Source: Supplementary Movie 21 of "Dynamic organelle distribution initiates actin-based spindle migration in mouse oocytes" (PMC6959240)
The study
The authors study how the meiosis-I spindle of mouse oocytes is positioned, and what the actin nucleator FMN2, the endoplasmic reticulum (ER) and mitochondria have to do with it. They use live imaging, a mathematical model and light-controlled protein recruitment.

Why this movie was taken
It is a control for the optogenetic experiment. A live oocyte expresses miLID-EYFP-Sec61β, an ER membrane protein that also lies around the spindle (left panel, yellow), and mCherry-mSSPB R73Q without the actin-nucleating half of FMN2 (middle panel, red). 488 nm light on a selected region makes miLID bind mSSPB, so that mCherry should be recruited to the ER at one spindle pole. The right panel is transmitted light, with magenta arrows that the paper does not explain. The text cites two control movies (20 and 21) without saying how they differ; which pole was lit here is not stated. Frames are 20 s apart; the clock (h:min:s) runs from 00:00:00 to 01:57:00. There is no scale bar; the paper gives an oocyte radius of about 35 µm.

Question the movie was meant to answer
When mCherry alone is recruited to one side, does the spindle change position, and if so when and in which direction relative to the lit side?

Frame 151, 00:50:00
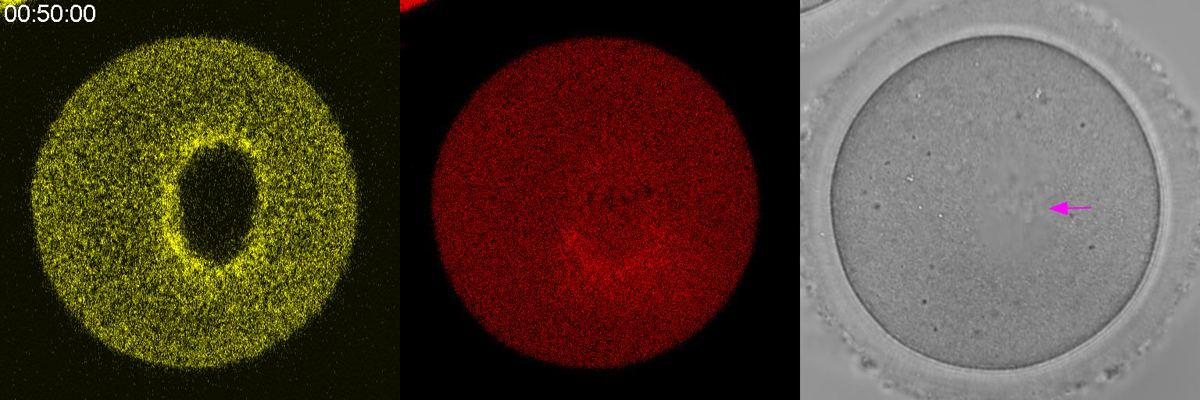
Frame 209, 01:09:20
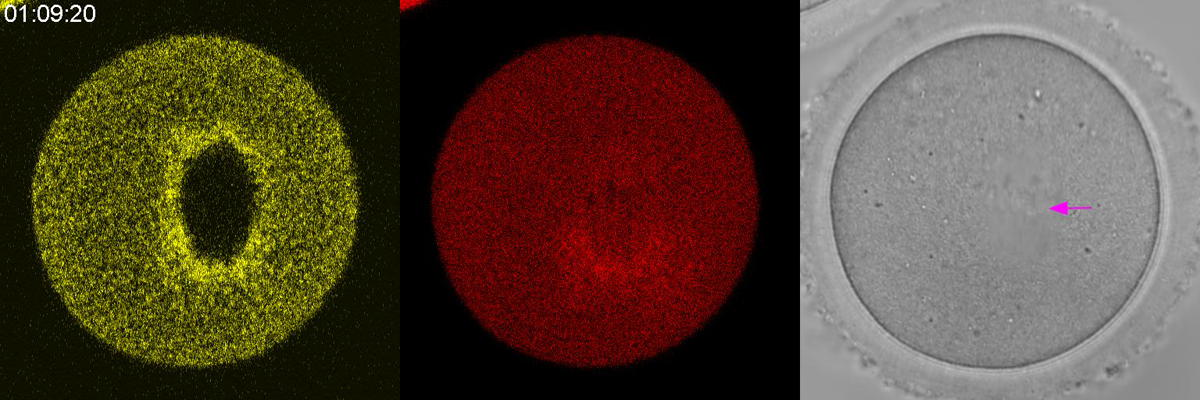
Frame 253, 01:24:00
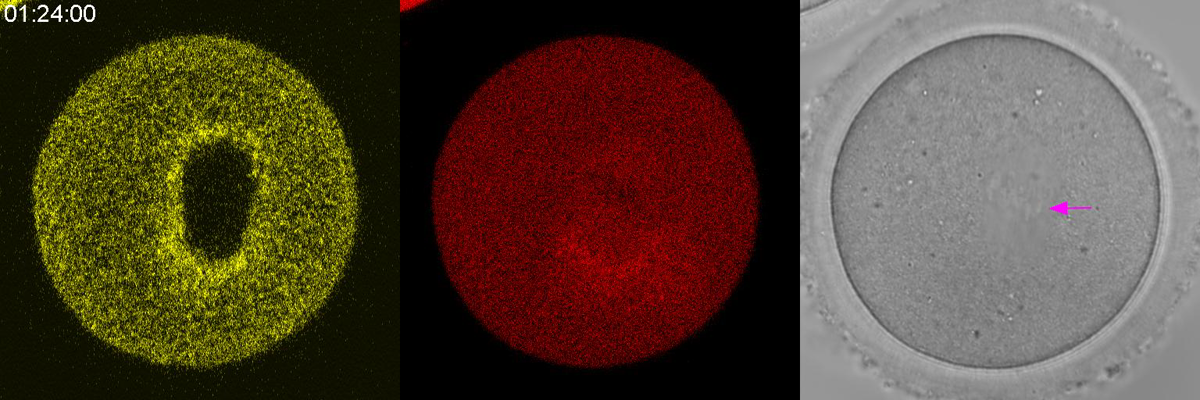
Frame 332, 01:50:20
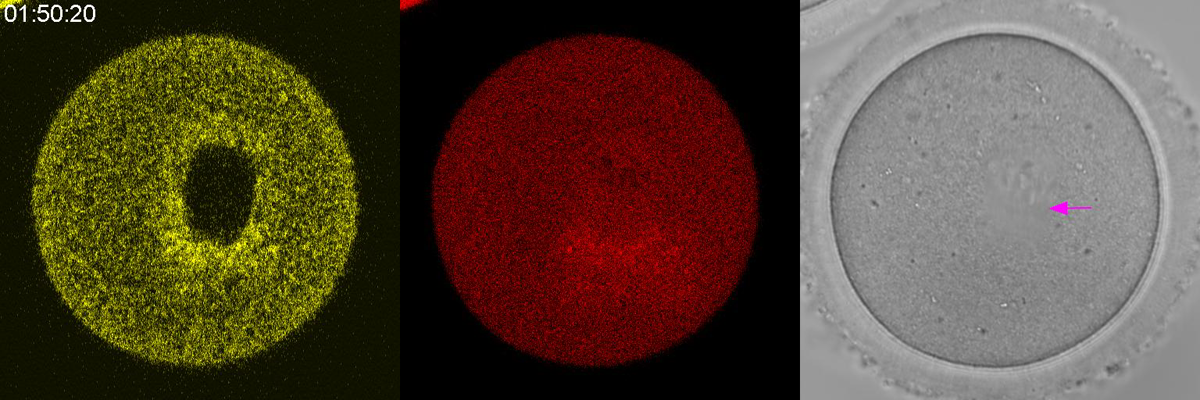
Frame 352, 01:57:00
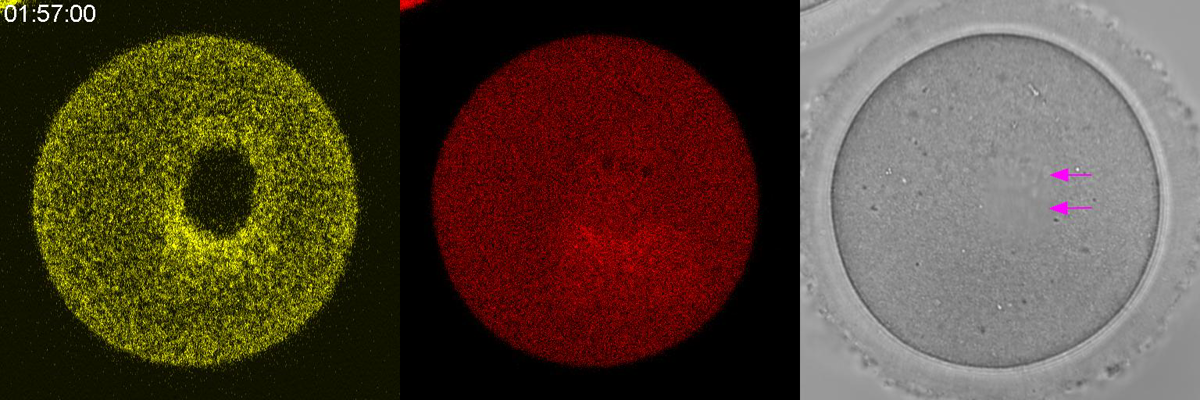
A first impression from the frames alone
Spindle region shortens on its leading side only, leaving the chromosomes off-centre. Seen: the chromosomes keep roughly their distance from the lit end, while their distance to the unlit end falls to about half and the unlit ER edge makes no net advance. Pure translation would keep the halves equal, and uniform shortening would shrink both. Inference: the leading half may tip out of plane, chromosomes may be pulled off the equator, or ER may invade over the leading pole. The last two would be unexpected features of FMN2-driven migration. The paper's question about displacement depends on which is true.

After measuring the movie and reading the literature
Chromosomes look off-centre, perhaps because the spindle tilts
In this single-slice movie of one mouse egg cell the chromosomes end up nearer the front of the spindle's outline, which also shrinks in length and width; a spindle tipping out of the imaged slice could account for it, but no depth data exist to prove that.

What decides the question is missing: no depth series, tubulin or pole marker was recorded in this movie, so I cannot show directly whether the spindle tilted.

What is seen, in this one cell, is clear. Relative to the oocyte, chromosomes move from +2 to -23 px, away from the lit lower pole. The unlit ER edge stays at -53 px and the lit edge follows from +56 to +40 px. The plate-to-unlit-edge distance falls from 55 to 31 px, and to about 20 px near the end; the other side grows from 54 to 62 px. The change begins long before frame 232. The outline narrows together with its shortening (0.77), and the chromosome row narrows from 59 to 50 px.

A fixed optical plane cutting a tilted, drifting spindle off centre would do this. A rigid ellipsoid of the starting size fits all seven time bins within 3 px, and predicts the narrowing of the row. The angle is loose, 18 to 41 degrees, and the same model also fits Movies 19 and 20, so it is a consistency check. Three results went against it. The leading ER edge did not blur. Transmitted light puts the chromosomes where the confocal slice does. And Movie 22 misses the model by 4-5 px in its last three bins: there the halves become unequal while the outline hardly shortens.

The pattern is found in 2 of 4 other movies (19 and late 22). It is absent in Movie 20, whose leading half does not shorten, and in Movie 9, chosen by the authors because the whole spindle stayed in focus, where the halves stay nearly equal. In Movie 19 the asymmetry starts with the opposite sign and flips, which is natural for a changing section but odd for a fixed property of the leading half. In the review file the authors explain a false ER asymmetry in an earlier version by tilt, and another group measured only spindles that stayed horizontal.

Fig. 5d shows this very cell with its smaller outline at 117 min and marks only chromosomes. Supplementary Fig. 3 quantifies ER intensity, not plate position. For this cell, chromosomes indicate 5-7 µm of displacement and the ER outline about 2 µm; both point away from the light.

I put off-centre sectioning at about 55% for this movie. A real shift of the plate remains possible, and a real cortex-side tubulin asymmetry is known.

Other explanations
1. True displacement of the plate toward the leading pole, or a truly shorter leading half (about 25%). For: transmitted-light agreement; Movie 22 late asymmetry that the tilt model does not fit; 3 of 3 cells whose leading pole is unlit end this way; PMC6063951 reports a real cortex/centre tubulin asymmetry (ratio 1.27, n=10). Against: Movie 20 (1 of 4 optogenetic cells) has no shorter leading half; Movie 9 does not; Movie 19 begins reversed; no pole marker. 2. ER advances over the leading pole or stops reporting the spindle end (about 12%). For: ER edge stalls while chromosomes advance. Against: no extra blur; ER rim brightness at that end shows no late gain (1.3-1.5 times cytoplasm); outline narrows as well. 3. An effect tied to the light (about 5%): the unlit half ends shorter than the lit half in 4 of 4 optogenetic cells (weakly in Movie 20). Against: only four cells, confounded with direction in three; loss of the lit rim by bleaching is contradicted in Movie 21, where it rises from 1.2 to 1.7 times cytoplasm. 4. Anaphase: no second chromosome set or elongation seen. 5. Stage drift or threshold: excluded by cell-relative coordinates, constant radius and three thresholds.

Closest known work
PMC6959240 (source with review file, opened): same class of artefact, tilt distorting the ER picture; differs: ER intensity at the back edge in another cell, not plate position. PMC6168559 (opened): measured spindle dimensions only in spindles that stayed horizontal; differs: anaphase. PMC6063951 (opened): cortex-side half has more tubulin and MTOCs in meiosis I, with chromosomes taken as spindle centre; a real half-spindle asymmetry, but no shorter half or displaced plate in the passages read. PMC11095938, PMC3128265 (search results, not opened): actin nucleators in migration. Left as new: only the unequal plate-to-ER-edge distances in this movie, which may be optical.

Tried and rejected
Edge blur and transmitted-light comparison as tests of tilt: both gave no support. Ellipsoid model on all four optogenetic movies: fits 21, 19 and 20 (7 of 7 bins each), fails late in 22. My first draft gave tilt 65% and quoted a single angle (33 degrees); the range is 18-41 degrees in the last bin and the probability was lowered. First chromosome detector caught the mCherry halo edge and was replaced. Transmitted-light texture was unusable in Movies 20 and 22. First Movie 9 segmentation failed (negative half-lengths), replaced by half-maximum profiles. Searches found no report of an off-centre plate during migration; they cover open titles and abstracts only.

